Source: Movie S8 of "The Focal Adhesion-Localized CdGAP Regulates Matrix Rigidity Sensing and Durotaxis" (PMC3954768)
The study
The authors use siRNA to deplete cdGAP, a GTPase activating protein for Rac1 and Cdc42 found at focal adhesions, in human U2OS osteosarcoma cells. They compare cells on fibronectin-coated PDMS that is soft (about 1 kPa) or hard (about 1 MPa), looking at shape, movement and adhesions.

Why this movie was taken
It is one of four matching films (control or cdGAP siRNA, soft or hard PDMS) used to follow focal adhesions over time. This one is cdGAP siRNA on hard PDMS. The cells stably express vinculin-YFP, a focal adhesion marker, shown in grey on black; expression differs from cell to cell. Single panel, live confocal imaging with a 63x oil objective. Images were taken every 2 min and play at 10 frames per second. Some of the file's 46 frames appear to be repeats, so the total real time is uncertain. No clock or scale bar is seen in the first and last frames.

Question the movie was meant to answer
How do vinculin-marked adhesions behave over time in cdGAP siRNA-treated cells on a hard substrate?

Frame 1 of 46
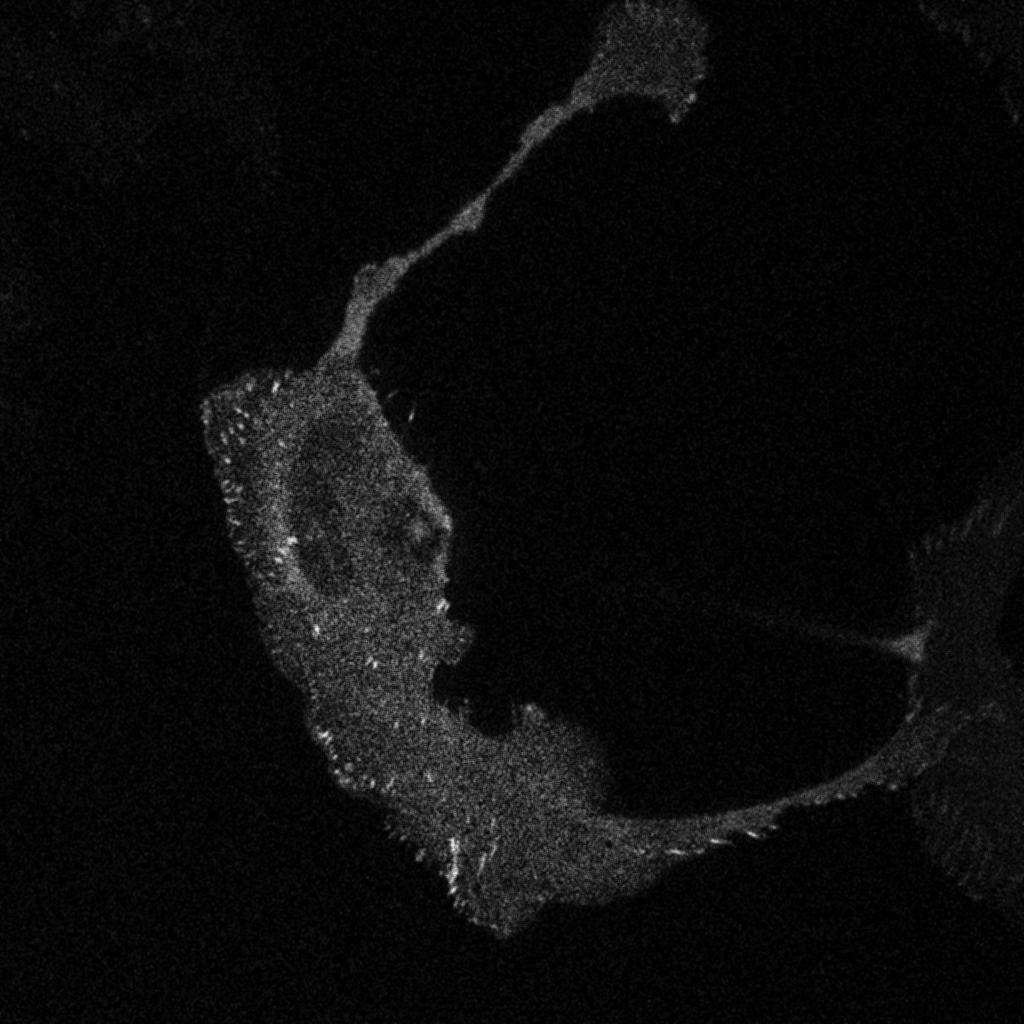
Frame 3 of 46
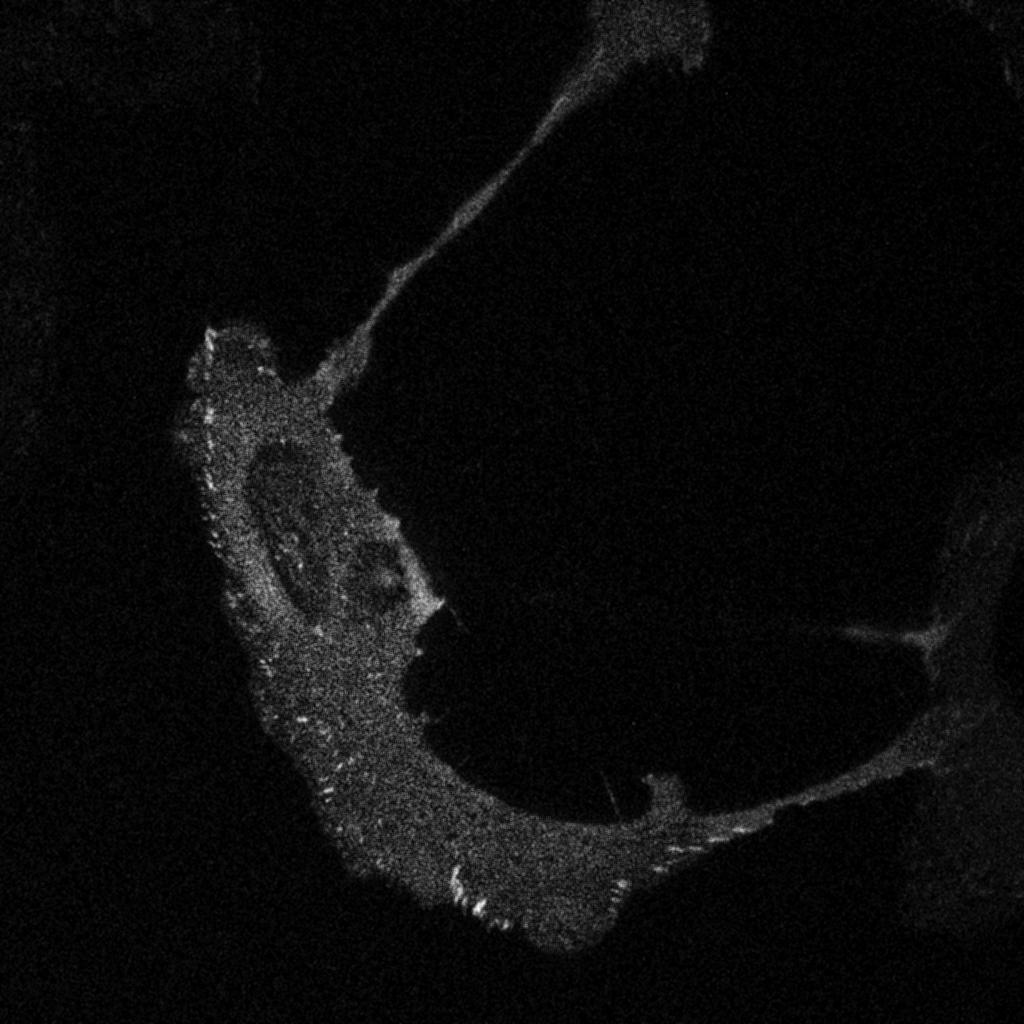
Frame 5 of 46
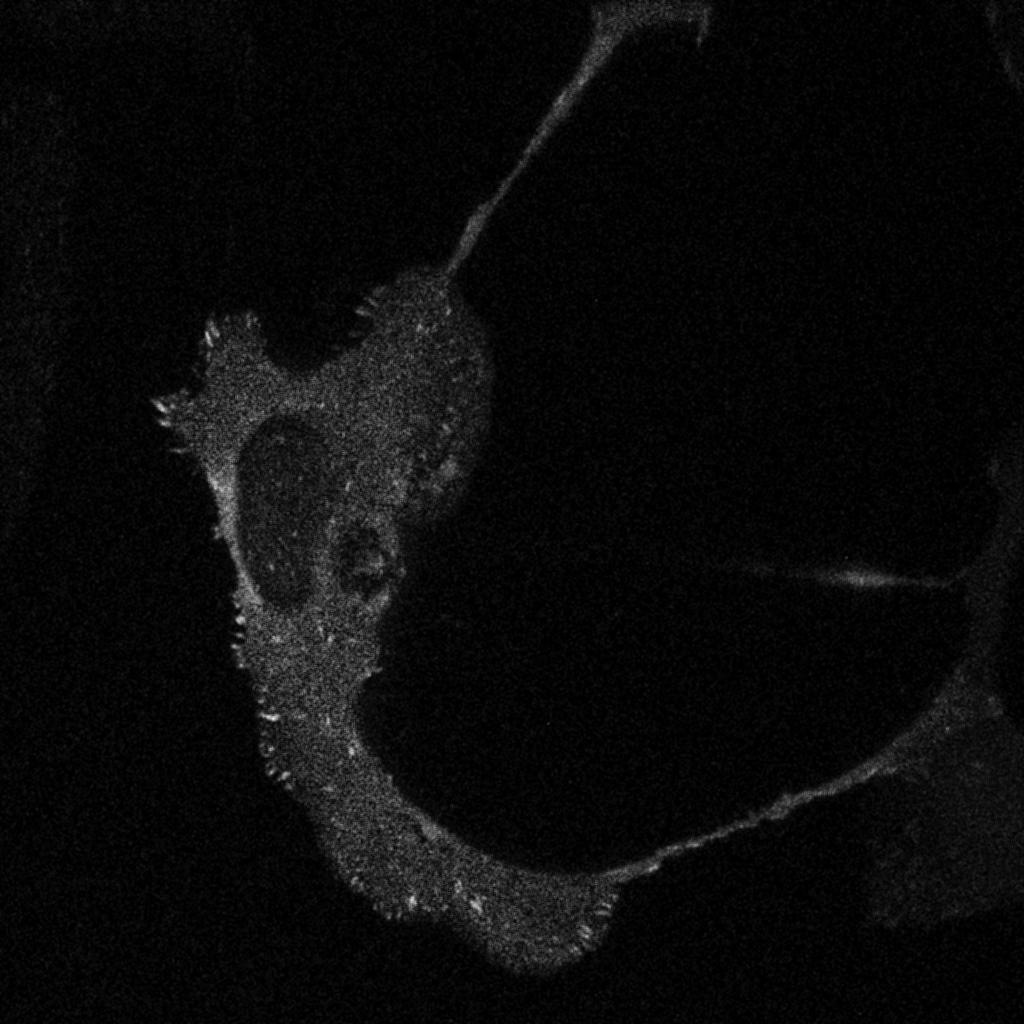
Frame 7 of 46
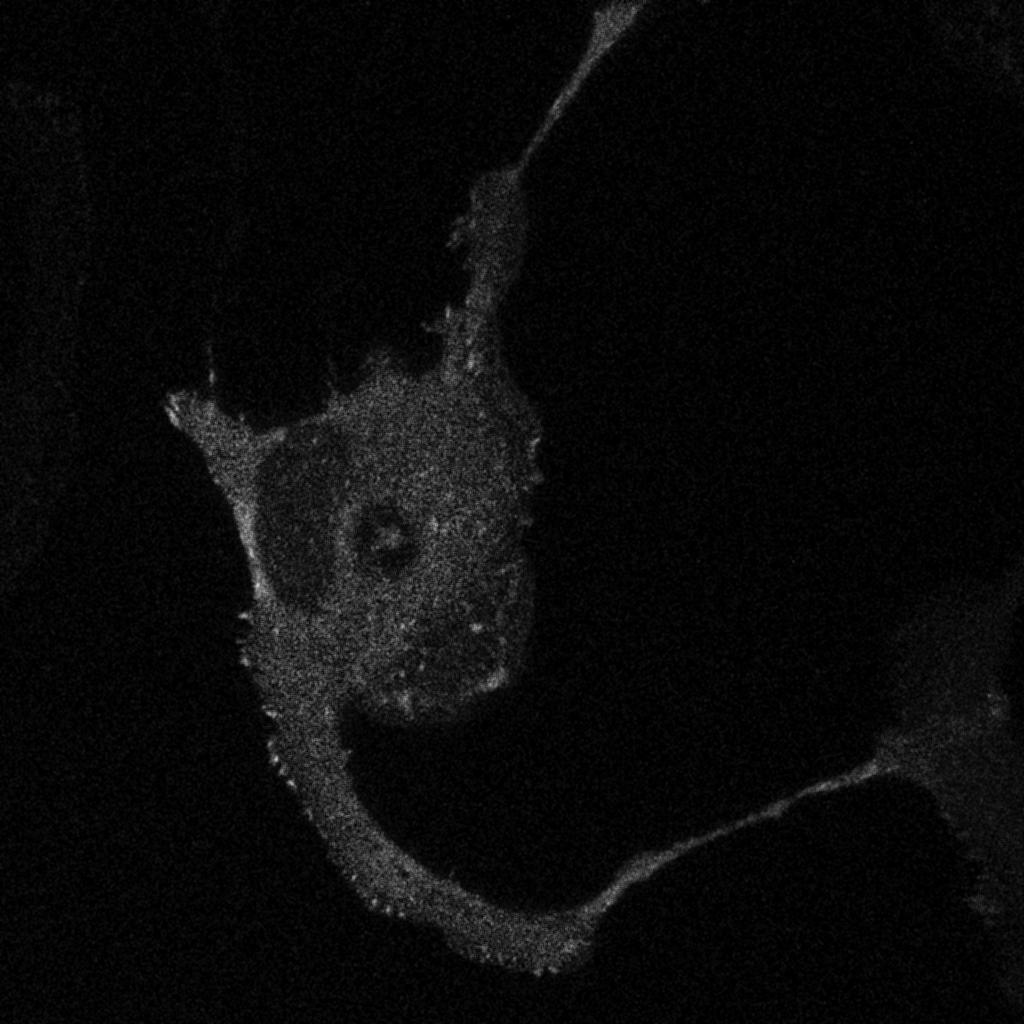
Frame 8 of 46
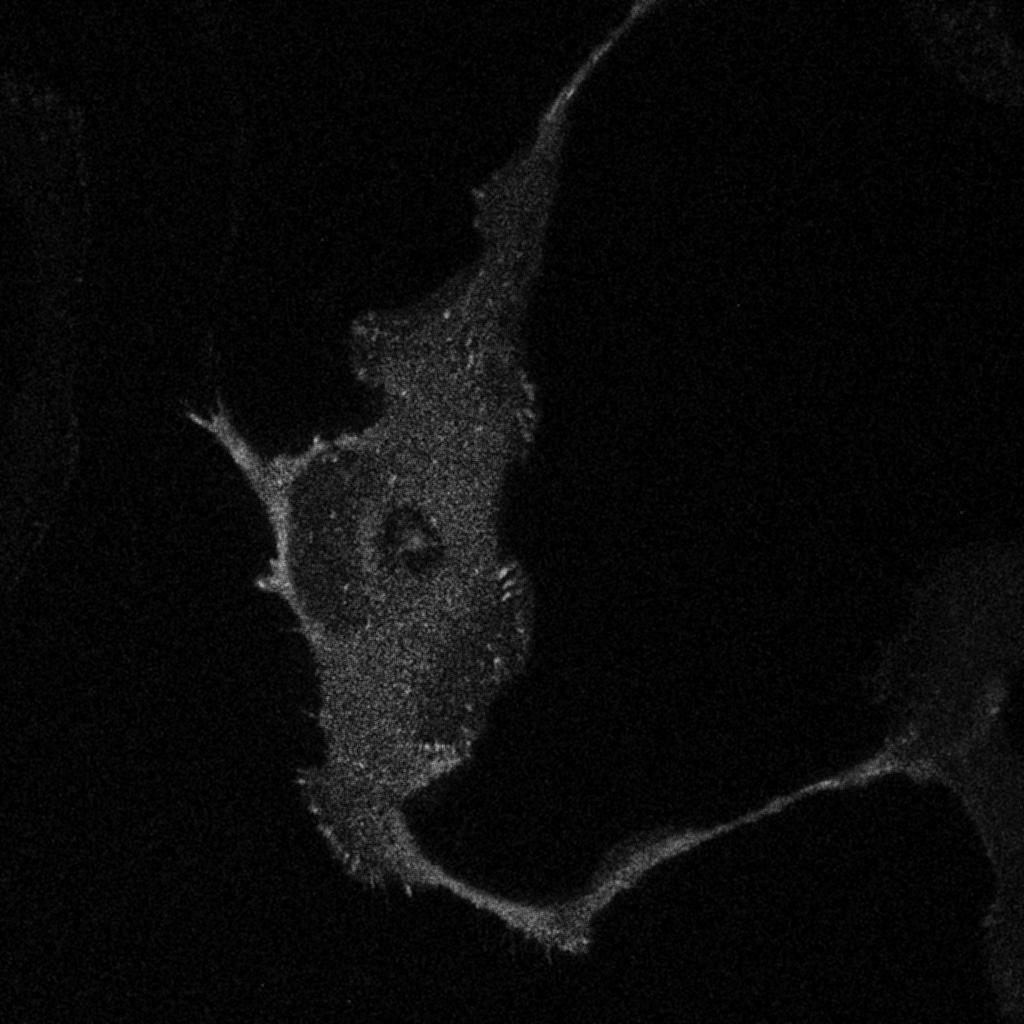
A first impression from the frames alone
A fine fibre from the neighbour reaches the main cell's new front, then vanishes. The notes do not mention this structure. A very thin, straight, vinculin-YFP-positive process projects from a spike on the neighbour's edge toward the main cell's concave side. A bright bead sits near the neighbour in frames 1-4 and lies farther out, toward the main cell, in frames 5-6. In frame 6 the fibre appears to run to the main cell's newly formed concave lamella, and by frame 7 it is gone. It could be a retraction fibre left by an earlier contact, a filopodium or a tunnelling-nanotube-like bridge, with the bead as moving cytoplasm or membrane. Raised Cdc42 activity could favour such processes, but that is a guess. The lamella spreading into the fibre's landing zone may be chance or contact guidance. A suspended fibre could also drift in and out of the confocal plane, so its disappearance does not prove rupture.

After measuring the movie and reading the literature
A tightrope of cell material between two cells
In one event, a fine beaded thread spans the gap between two cancer cells for six frames and is gone in the seventh; it looks most like an ordinary tether left from earlier contact, though whether it hung free, joined both cells or belonged to the brighter cell was not tested.

This is one fibre between one pair of cells. Whether it was suspended, continuous with both cells, or owned by the bright cell cannot be tested here: there is no z-stack, membrane dye or second colour.

What is seen. A fine line with a bright bead is detected in 6 of 6 frames (1-6; z 4.3-20.7, frame 3 marginal) and 0 of 6 control frames (7-12; 3.3-4.0). All frames are distinct and stage shift is at most 2 px per frame. The full span, about 490 px, is seen only in frame 6, and is weak near the neighbour.

Three parts of the first reading change.

First, outward growth from the neighbour is less likely than a tether already in place, but is not excluded. Faint patches lie far out along the line in frames 1 and 2, yet frames 3-5 lack firm ones. The near part swings about 100 px sideways, which speaks against a substrate-bound trail. It does not rule out a free process, because the neighbour's spike moves with it. A weak middle and sudden full visibility suggest a fibre partly out of focus; that is inference.

Second, the bead's outward journey is mostly the neighbour's edge receding, from x 904 to 998. A bead is at 855 in frame 3 and 858 in frames 5 and 6; frame 4 is ambiguous. The bead is 6.2-8.4 times the neighbour's brightness and 1.3-1.8 times the main cell's. Main-cell tethers give 1.7-3.7, so overlap is slight, and no dim-cell tether was measured. Main-cell ownership is only a lean.

Third, the lamella did not start at the fibre. It appears in frame 4 about 150 px above the line and reaches it in frame 6; its front later advances as far below the line. One event cannot exclude some influence.

In frame 7 the fibre is gone as the neighbour re-spreads. Rupture, reabsorption and defocus remain open.

Beaded threads were noticed in 3 of 5 other movies, including control cells on hard PDMS where they form by retraction. They were not counted, so nothing links them to cdGAP.

The passages read and Figs 1-3 and S1 do not describe such bridges; Fig 4, durotaxis, was not opened. Threads left as cells move apart, with bulges, thinning and breakage, are established, and U2OS cells have yielded nanotube fractions.

Verdict: real structure, most likely an ordinary intercellular tether (about 65%), nothing new.

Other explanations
(1) Open tunnelling nanotube: looks suspended, beaded and connecting; actin, open ends and transfer untested. About 15%, overlapping with the main explanation, since dislodgement can produce either.
(2) Filopodium or other process growing from the neighbour: for, anchored at its spike, moves with it, and longest in frame 6; against, far patches already in frames 1-2 and a bead much brighter than the neighbour, both indirect. About 20%.
(3) Substrate-bound trail: against, sideways motion. About 5%.
(4) Late division bridge: the start is not seen, no evidence for it. About 5%.
(5) Scan or splice artefact: against, six distinct frames, changing angle, 0 of 6 control frames. Below 1%.
(6) Contact guidance of the lamella (separate question): against, it starts about 150 px from the line, and the front later advances as far at rows below the fibre (row 630: 371 to 528 in frames 6-7). About 10%, n = 1.

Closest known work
Nearest, opened by keyword: PMC9030013. Connections form after contact as cells move apart, thin, break and retract to one parent; they are not in a single focal plane and carry bulges called gondolas, also on flat 2D. Same: beaded thread between cells whose facing edge recedes, then loss. Differs: its cells are mesothelioma, mainly on nanofibres, with formation seen. Left as new here: nothing beyond one untested example in vinculin-YFP U2OS cells after cdGAP siRNA.
PMC13237313 (opened by keyword): dislodgement is one of two main formation modes; Cdc42 data contradictory; TNT fractions were obtained from U2OS cells.
PMC7018976 (opened by keyword): theory of beads on nanotubes.
Abstract openings only: PMC11383530 (TNT proteome), PMC10374973 (Cdc42 axis in TNT-like projections), PMC7617726 (swellings on retraction fibres).

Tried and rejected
Growth from the neighbour: disfavoured, not excluded; far patches in only 2 of 5 frames. Active bead transport: not established; x 855-858 in frames 3, 5, 6 while the edge recedes. Lamella started by contact: not supported. Repeated or spliced frames: none. Fibre width as a defocus measure: too noisy. Recoiled bead in frame 7: only the gap was searched, not found. Thread frequency in control against knockdown: not done. Brightness of dim-cell tethers: not measured.

